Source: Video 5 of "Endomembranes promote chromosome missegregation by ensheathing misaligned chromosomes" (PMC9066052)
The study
The authors ask what happens in mitosis to chromosomes that are not aligned at the metaphase plate and lie among the internal membranes (mainly endoplasmic reticulum, ER) around the spindle region. They film living human cells, follow the fate of each cell, and compare untreated cells with cells pretreated with GSK923295, a CENP-E inhibitor that is washed out before filming and is used to raise the number of misaligned chromosomes.

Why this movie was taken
It is the control example for the fate-tracking experiments. It shows an RPE-1 cell (human, stably diploid) without the inhibitor, stably expressing GFP-Sec61β (green, marks the ER); DNA is stained with SiR-DNA (red). Single panel, both colours merged. The clock is hh:mm and runs from 00:00 to 00:18 over 7 frames, so about 3 min apart if evenly spaced. Scale bar 10 µm. Live fluorescence microscopy; the paper is not fully clear on which microscope was used for this film.

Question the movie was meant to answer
In a control mitotic cell, how are the chromosomes and ER arranged over time, and what is the outcome of mitosis?

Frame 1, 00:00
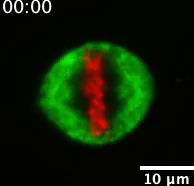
This RPE-1 cell is in metaphase, with its chromosomes gathered on one plate midway between the two halves of an unlabelled spindle. The nuclear envelope broke down earlier in mitosis and its membrane proteins dispersed largely into the ER, so no nuclear boundary now separates chromosomes from membranes. Instead, the spindle keeps a territory of its own. GFP-Sec61β shows the ER packed between spindle and cell cortex, thickest around the two polar regions and thinned to a narrow rim where the plate ends approach the cortex. The ER-poor zones flanking the DNA mark where the spindle must lie; dense microtubules probably exclude large membranes, and work in other cells shows that ER is also actively cleared from chromosomes. Fainter ER signal reaching inward on both sides may be membrane around the poles.

SiR-DNA shows no chromosome lying out in the ER in this optical plane, although the plate edges are slightly ragged and come close to the peripheral membrane. Kinetochores are probably attached to both poles, but the markers cannot report attachment or checkpoint state. With no CENP-E inhibitor to raise misalignment, this cell provides the baseline: does a plate free of membrane-embedded chromosomes divide cleanly?

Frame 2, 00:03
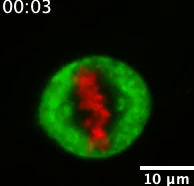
The cell is still in metaphase: its sister chromatids have not separated into two masses, and the DNA remains one plate between the two ER-poor spindle zones. The plate is not static, though. It now leans and has a more stepped outline, with chromatin bulging toward one pole or the other. Part of the lean is probably the spindle rotating, since the line between the poles seems to tilt the same way. The raggedness may reflect chromosomes oscillating on kinetochore microtubules, or a slightly different optical section.

Small Sec61β-positive patches now stand out on either side of the plate, roughly 10 µm apart, strengthening the earlier idea that some ER gathers around the poles, perhaps through microtubule-linked transport or tethering. At the plate's ends, a little chromatin overlaps the ER signal. These are plate-edge contacts, and blur could contribute; no chromosome is seen isolated deep in the membranes. The cell has not yet visibly committed to anaphase.

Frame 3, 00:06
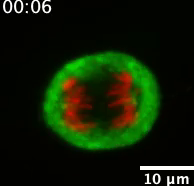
The cell has entered anaphase: its sister chromatids have come apart and moved toward opposite poles, leaving two chromatin masses roughly 10 µm apart. To trigger this, APC/C-Cdc20 must have become active, allowing separase to cut cohesin, so the spindle checkpoint was satisfied. Each set travelled about 5 µm within one 3-min interval. Chromosome arms trail toward the midzone, as expected when kinetochores lead and arms drag behind. None spans the gap in this plane, so there is no visible bridge or lagging chromosome. One small, faint SiR-DNA patch lies about 1 µm poleward of one set, among polar ER. It may be a chromosome part cut by the focal plane or an image artefact; one dim patch in one frame does not show a membrane-embedded chromosome.

The chromatids now lie near the presumed polar ER patches, and Sec61β signal overlaps their poleward faces. This could be pole-associated membrane or the first ER contact preceding envelope reassembly; blur may add to it. The midzone remains ER-poor, probably still filled by spindle microtubules. The cell has lengthened slightly along the division axis, consistent with early spindle elongation, but no cleavage furrow is evident.

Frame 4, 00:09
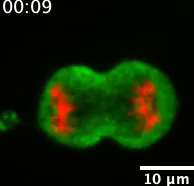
The cell has moved into late anaphase and started cytokinesis. The sister chromatid masses are now about 16 µm apart, up from roughly 10, while the cell has lengthened by about 4 µm. Spindle elongation (anaphase B) therefore probably drives much of this separation, with midzone microtubules sliding apart and cortical dynein pulling on the poles. The trailing arms have mostly drawn into compact masses, and no chromatin is left between them in this plane.

A furrow has cut in from both sides midway between the masses, narrowing the cell to about 12 µm there. Its position fits midzone signals activating RhoA, and so actomyosin contraction, at the equatorial cortex.

ER lies thick beneath the furrow and faintly enters the formerly dark midzone, while thinning at the poles. Constriction may push it inward as the spindle's exclusion weakens. Sec61β forms no continuous rim around either mass, so last frame's poleward overlap was not clearly early envelope formation.

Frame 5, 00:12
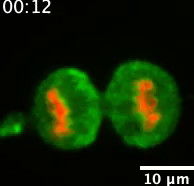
The cell is now in telophase, closing off two daughters and beginning to wrap each chromatid set in membrane. The furrow has narrowed the connection from about 12 to 4–5 µm in 3 min, as expected for an actomyosin ring tightening around midzone microtubules. The DNA masses remain about 16 µm apart, so anaphase B has essentially finished while ingression was fast. No chromatin lies in the bridge in this plane, so the furrow is not visibly cutting across DNA.

Sec61β now follows the chromatin edges, most clearly on the midzone-facing sides. Its signal over the DNA has risen from about 0.6 times to slightly above that of the surrounding cytoplasm. This is probably ER spreading over chromatin to rebuild the nuclear envelope, permitted by falling Cdk1 activity and dephosphorylation. The timing fits HeLa cells, where ER begins to contact chromatin 4–6 min after anaphase onset (PMC11239909); blur and the lack of a pore or lamina marker leave closure untested. Trailing arms have drawn in further and one mass is smoother, but the other stays notched and neither has shrunk, so compaction has probably levelled off.

ER also reaches into the former spindle territory, although darker areas persist there. It is now weaker at the poles than on the midzone side, and remains concentrated near the furrow in one daughter. That daughter's outer side is faintly linked to an ER-containing patch beyond it, possibly a process or retraction fibre.

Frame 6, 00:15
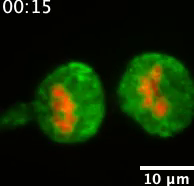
The two daughters have now separated at the level of this plane: a gap of about 2 µm with almost no Sec61β signal replaces the 4–5 µm neck. A thin midbody bridge, ER-poor or out of plane, probably still joins them, since in HeLa cells even the bridge microtubules are cut only about 90 min after ingression (PMC10908825). The chromatin masses remain about 16-17 µm apart, with none stranded between them.

The chromatin has broadened in both daughters. In one it also looks dimmer and lobed, with weak DNA signal between the lobes. Early decondensation probably contributes, but a curved chromatin disc cut obliquely as the daughter turned could give the same lobes, so they are not evidence of separate nuclei.

Sec61β signal over the chromatin is about as strong as at 00:12, so the membrane gained then has been kept rather than visibly extended. The larger change is in the former midzone territory, which ER has now mostly filled, as expected while spindle microtubules disassemble. ER remains weaker on the polar side of both daughters, and envelope closure remains unproven. The ER-containing process at one daughter's outer side is now more clearly joined to it.

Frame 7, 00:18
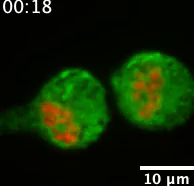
Both daughters are moving from telophase toward interphase, and their chromatin is loosening: each mass is broader and SiR-DNA is dimmer, fitting decondensation, although total DNA signal in this plane also fell, so rotation, focus or bleaching could contribute. Each mass has a DNA-poor gap containing Sec61β signal. Ring-shaped chromatin discs with ER in the centre are a likely cause, and the lobes in the second daughter now look like parts of one mass, supporting the caution against reading separate nuclei.

ER has partly filled the polar area of that daughter, so spindle exclusion is probably fading, though the polar side stays slightly weaker. Sec61β over the chromatin has dropped a little in both daughters, as might happen if the expanding chromatin forms an interior that ER cannot enter; no clear closed rim confirms it. The other daughter's chromatin has tilted by roughly 25° and shifted beside an ER-containing process whose base has widened, probably as the cell begins to respread. The second daughter extends a small ER-filled bump toward its sister; the gap is now about 1 µm, and abscission cannot be judged.

The control outcome is two daughters, each with one main chromatin mass and no bridge or micronucleus visible in this plane. Exact chromosome number and envelope closure remain untested.

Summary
In metaphase (00:00–00:03), this RPE-1 cell held its chromosomes in one plate within an ER-poor spindle territory, with GFP-Sec61β-marked ER packed around it. The markers do not show microtubules, but spindle exclusion of large membranes probably maintains this arrangement. Between 00:03 and 00:06 the sister chromatids separated to about 10 µm with their arms trailing, implying that APC/C and separase had acted. By 00:09 they were about 16 µm apart in a longer cell, which fits spindle elongation, and a furrow had formed midway between them. The furrow narrowed to 4–5 µm by 00:12, and the daughters looked separate in this plane by 00:15, although a thin midbody bridge may persist.

As division finished, ER moved into the former spindle territory. Its signal over the chromatin rose mainly between 00:09 and 00:12, consistent with nuclear envelope rebuilding, then held level at 00:15 and eased slightly at 00:18. By 00:18 the chromatin was broader and dimmer, probably from early decondensation, and one daughter had a broad ER-containing process at its outer side.

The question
In this control cell, the chromosomes aligned on one plate, separated from most ER by the spindle territory, and mitosis produced two daughters with one main chromatin mass each. The movie answers this clearly for arrangement and visible outcome. The 00:00 frame shows the plate and surrounding ER, 00:06 and 00:09 show two chromatid sets without a bridge or lagging chromosome, and 00:15–00:18 show the daughters without a visible micronucleus. It answers only partly whether segregation was accurate: chromosomes were not counted, other planes are unseen, and filming stops before interphase. A faint DNA patch beside one set at 00:06, not seen in any other frame, is too weak to call a misaligned chromosome. One cell without clear misaligned chromosomes cannot show what membrane-embedded chromosomes do.

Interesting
First, ER was thick around the poles until 00:06, roughly even at 00:09, and by 00:12 stronger on the midzone-facing side of both daughters. The shift therefore accompanied furrowing. Furrow-driven flow or changing microtubule attachment could move it. I am fairly confident in the shift, less so in the cause; volumetric imaging with labelled microtubules and acute myosin inhibition would test it.

Second, DNA-poor gaps containing Sec61β appeared within both chromatin masses at 00:18. They may be the centres of ring-shaped discs, or channels that the envelope must still seal. Confidence is low to moderate; 3D imaging with lamin, BAF and ESCRT-III markers would distinguish these.

Third, an ER-containing patch outside the cell at 00:09 is faintly linked to one daughter at 00:12, more clearly by 00:15, and has a wider base at 00:18. One daughter may respread earlier along an older adhesion or retraction fibre, but a neighbour or out-of-plane connection is possible. Confidence is low; membrane and adhesion labels, imaged longer, would test this.

